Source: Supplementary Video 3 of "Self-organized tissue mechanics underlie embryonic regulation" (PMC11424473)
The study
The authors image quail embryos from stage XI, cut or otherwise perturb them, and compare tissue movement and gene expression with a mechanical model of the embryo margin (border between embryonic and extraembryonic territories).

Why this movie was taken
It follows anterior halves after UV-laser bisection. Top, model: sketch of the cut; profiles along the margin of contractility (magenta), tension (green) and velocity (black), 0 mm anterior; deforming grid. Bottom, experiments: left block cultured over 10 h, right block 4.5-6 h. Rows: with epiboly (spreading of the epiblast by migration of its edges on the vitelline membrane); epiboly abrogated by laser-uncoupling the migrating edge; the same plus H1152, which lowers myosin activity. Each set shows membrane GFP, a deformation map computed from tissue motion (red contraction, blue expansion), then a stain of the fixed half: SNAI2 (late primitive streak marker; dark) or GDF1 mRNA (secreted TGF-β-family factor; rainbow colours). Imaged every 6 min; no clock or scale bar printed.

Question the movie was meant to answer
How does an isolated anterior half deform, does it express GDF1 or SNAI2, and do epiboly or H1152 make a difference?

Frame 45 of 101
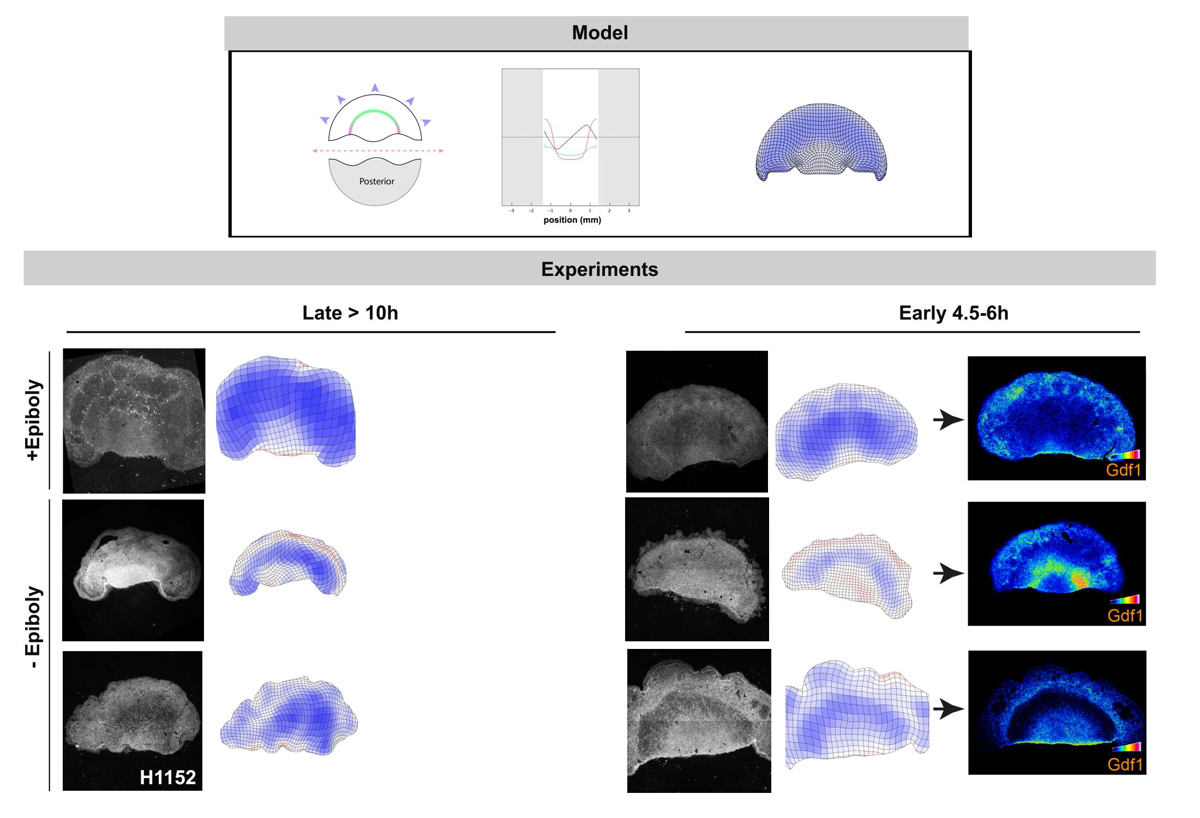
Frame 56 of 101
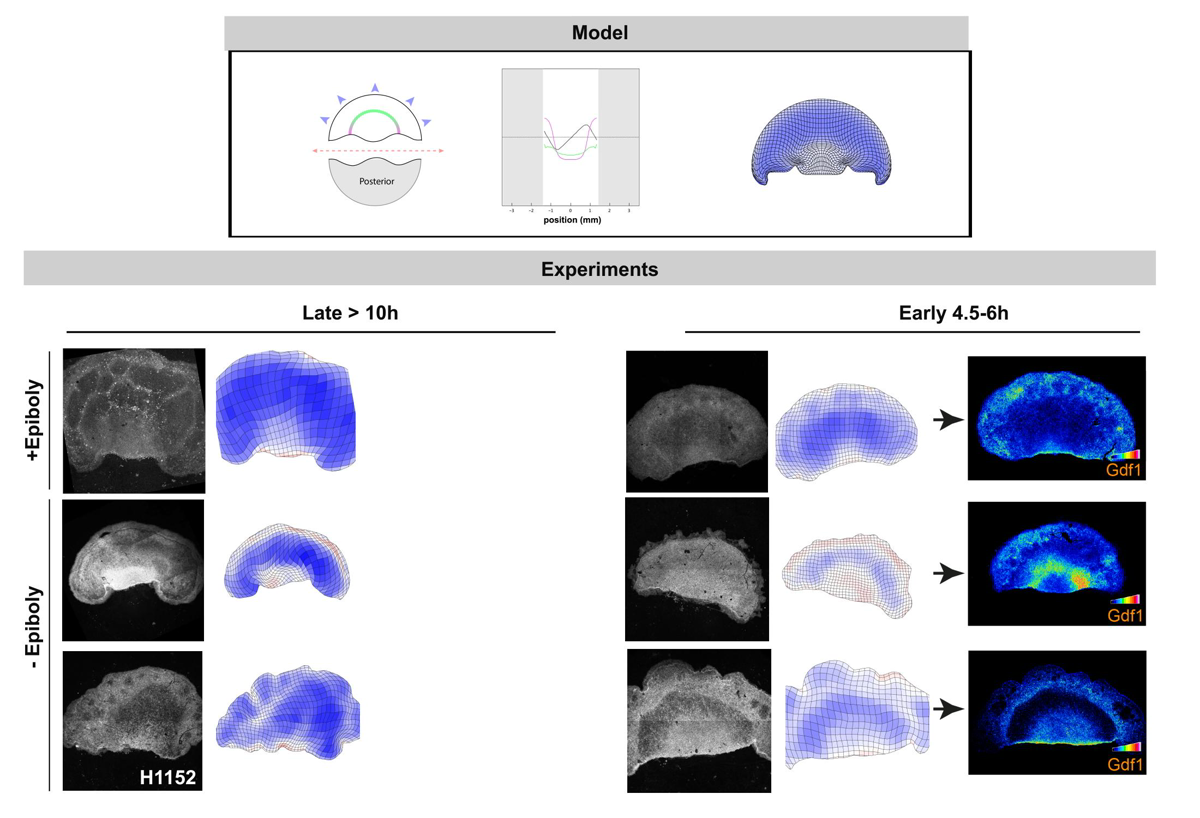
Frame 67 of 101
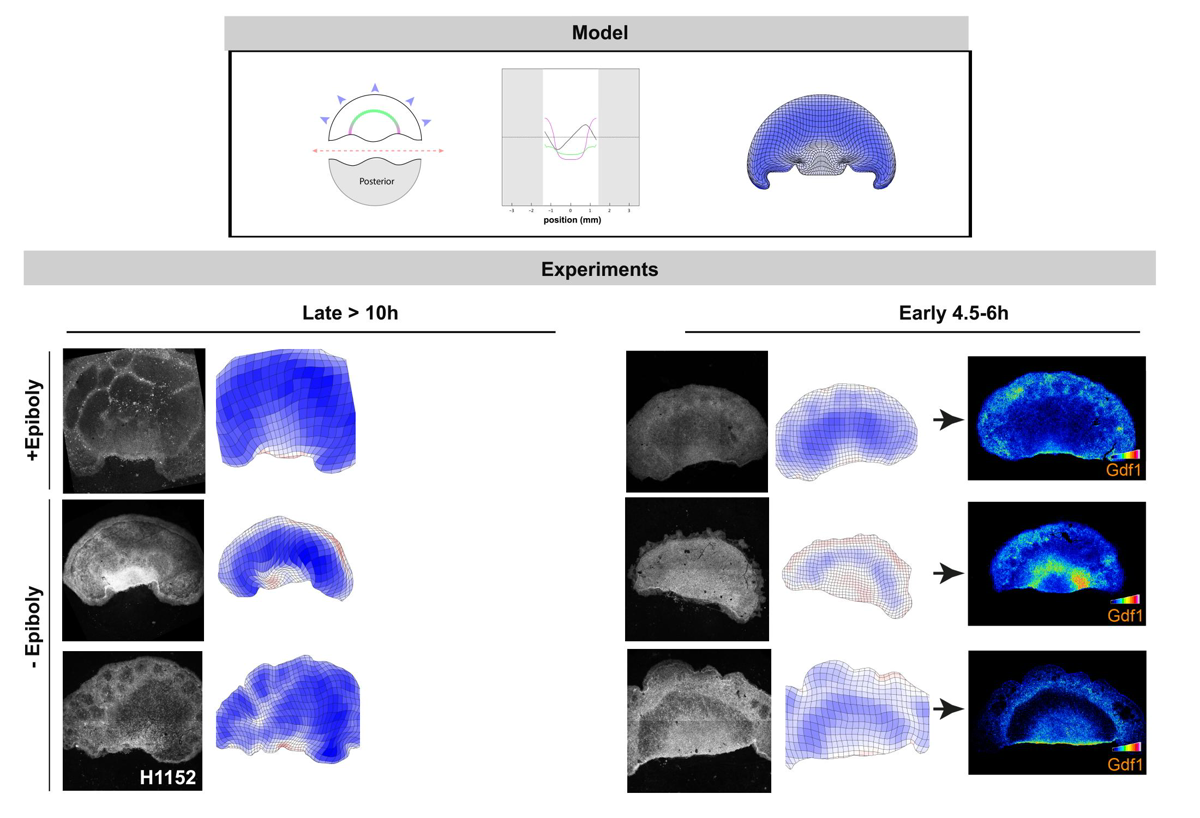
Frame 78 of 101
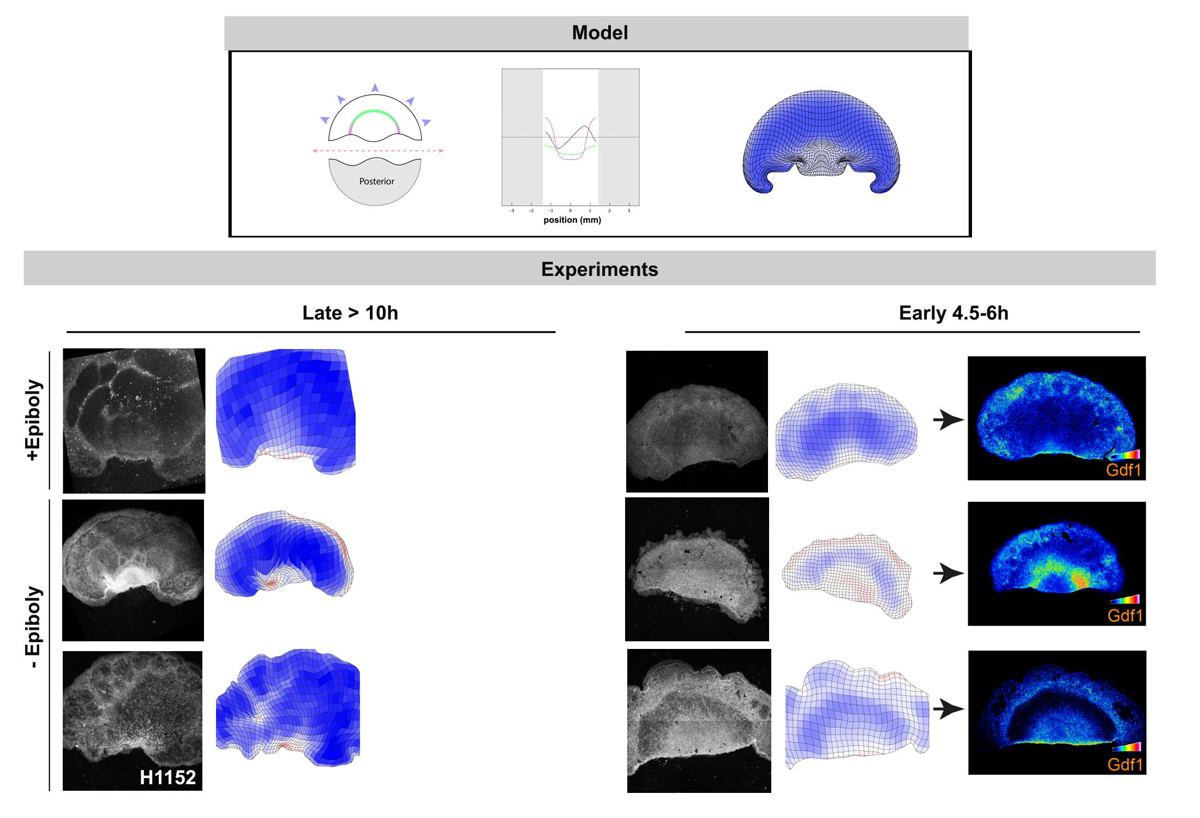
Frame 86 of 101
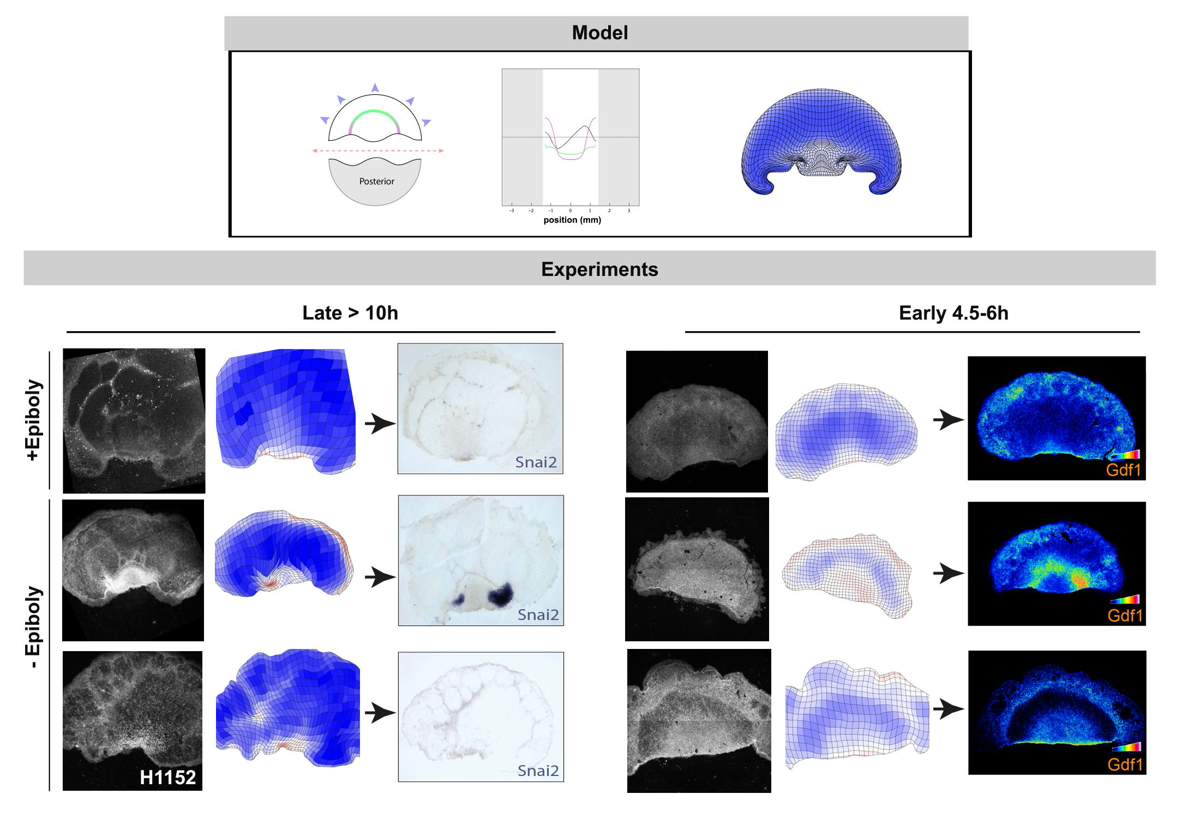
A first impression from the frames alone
Contraction keeps focusing after the sheet has healed to its rim, suggesting a transient release is enough. Seen: the last anterior opening closes between frames 56 and 67. The compacted patch then narrows and peaks while the expansion arc around it deepens. Established: epiboly pulls on the sheet through the edge cells. Inference: once contraction passes a threshold, feedback through myosin, tension or GDF1 may hold it against restored pull. The tissue would then remember a temporary drop in tension. Alternatively, the healed seam transmits little force.

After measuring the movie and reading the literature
Contraction continues after the embryo's cut edge heals
In one half quail embryo whose crawling rim was cut loose, the gap healed after about ten hours and the tissue beside the other cut kept compacting, but a drug-treated half that formed no streak did so too, so this does not show that a brief release of pull is enough.

The early bird embryo is a disc stretched by cells crawling at its rim. Here an anterior half was freed from that pull by cutting the rim loose. The first reader saw the cut heal while contraction beside the bisection line went on, and proposed that a temporary release is enough. The tests that would show this (recoil across the seam, timed healing with re-cuts, live myosin or GDF1) cannot be run on this movie.

The sequence itself is seen in the one such half available. The slit is mostly sealed by frames 42-46 and the last opening is gone by about 59-60, roughly 10.5 h on an inferred clock. From frame 58 to 82 the red patch in the authors' map doubles in summed redness and triples in peak without narrowing; the bright GFP patch narrows slowly, from before closure. My flow has compaction continuing but slowing. The expansion arc deepens smoothly with no step at closure.

The controls cut against the strong reading. The H1152 half doubles its cut-side redness over the same frames, is redder until about frame 72-74, and in my flow compacts more after frame 56 than the untreated half, yet has no SNAI2. Only the epiboly half stays flat. Late redness at the cut is therefore not proof of self-sustained contraction.

Is the pull restored? Motion crosses the seam: the rim reaches 0.64 px per frame at three of three positions and tissue just inside follows at 0.55. The disc grows more slowly than with epiboly, but slower still with H1152, so that measure does not read out pull. Force is unknown.

The simplest account needs no special memory. The paper reports foci within 1-2 h, GDF1 by 4.5 h and streaks in five of five uncoupled halves. In this half the focus exceeds both controls by frame 31, though it was selected later. Obliquely cut parts form streaks with no uncoupling described, suggesting epiboly hinders initiation more than maintenance. The authors call the contraction self-sustained, and Fig. 3m plots it past healing; I found no discussion of rim healing in these halves. A chick study describes the same contest of forces.

One caution: this half's GFP and map are mirrored relative to Fig. 3 while its SNAI2 picture is not, so contraction and the larger SNAI2 patch look opposite in the movie but match in the figure.

Verdict: observation partly confirmed in one half; interpretation untested.

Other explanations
1) Pull is not really restored in the embryonic disc (about 30%). For: after closure disc area grows ~0.04 per h against ~0.12 per h with epiboly (figure durations). Against using that number: the H1152 half, also uncoupled, grows only ~0.01 per h at that time, so disc growth does not track pull simply. Against full disconnection: after frame 60 the outer edge advances 0.64 px/frame at 3 of 3 positions, up from 0.18-0.33 at frames 18-38, and tissue just inside the seam moves at 0.55. Motion crosses the seam; force is unknown. Edge speed had already risen at two of three positions by frames 42-58, so reconnection is not tied to the last closure. Fall-off of speed towards the disc also occurs with epiboly.
2) True hysteresis in tension-myosin feedback (about 20%, overlapping the best account). For: the paper's model has nonlinear strain feedback and an instability. Against: no bistability test; no 'bistab', 'hystere' or 'memory' passage returned.
3) Passive compaction or curling at the cut edge, or cumulative-map distortion (about 30% as a contributor). For: the H1152 half shows the same late rise, with a stronger fall in my flow. Against: flat in the epiboly half; SNAI2 only in the untreated uncoupled half.

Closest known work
Nearest opened paper: PMC11424473 (the source, opened in passages). Same embryo and same continuing contraction, called 'self-sustained'; its obliquely cut halves (Ext. Data Fig. 4) suggest an established contraction survives epiboly. Left as new: only the timing of rim healing relative to contraction in this one half.
PMC12137940 (opened in passages): chick embryo size set by epiboly against embryonic myosin contraction, with epiboly blocked; same opposing forces, no release-and-reconnection in the passages read.
Abstract only: PMC10241863 (vitelline-membrane tension and axis formation, different manipulation), PMC9490332 (edge cells drive epiboly), PMC12164025 (mechanical bistability in intestinal organoids).

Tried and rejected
GFP brightness as main evidence: illumination steps. Automatic gap area after frame 60: it picks up dim outer rim, not a hole. Total margin length by my flow: grows 1.85x in the late uncoupled half while Fig. 3m keeps about 2 mm, so my arc fails to reproduce the authors' margin and is not used as margin strain; disc-area rates share that weakness. A rate step at closure in the arc and disc area: none found. Edge speed after ~frame 74: edge plateaus near the image top. Literature searches for transient release and reconnection of epiboly: no match in abstracts. The call budget is spent, so no further test could be run at this revision.

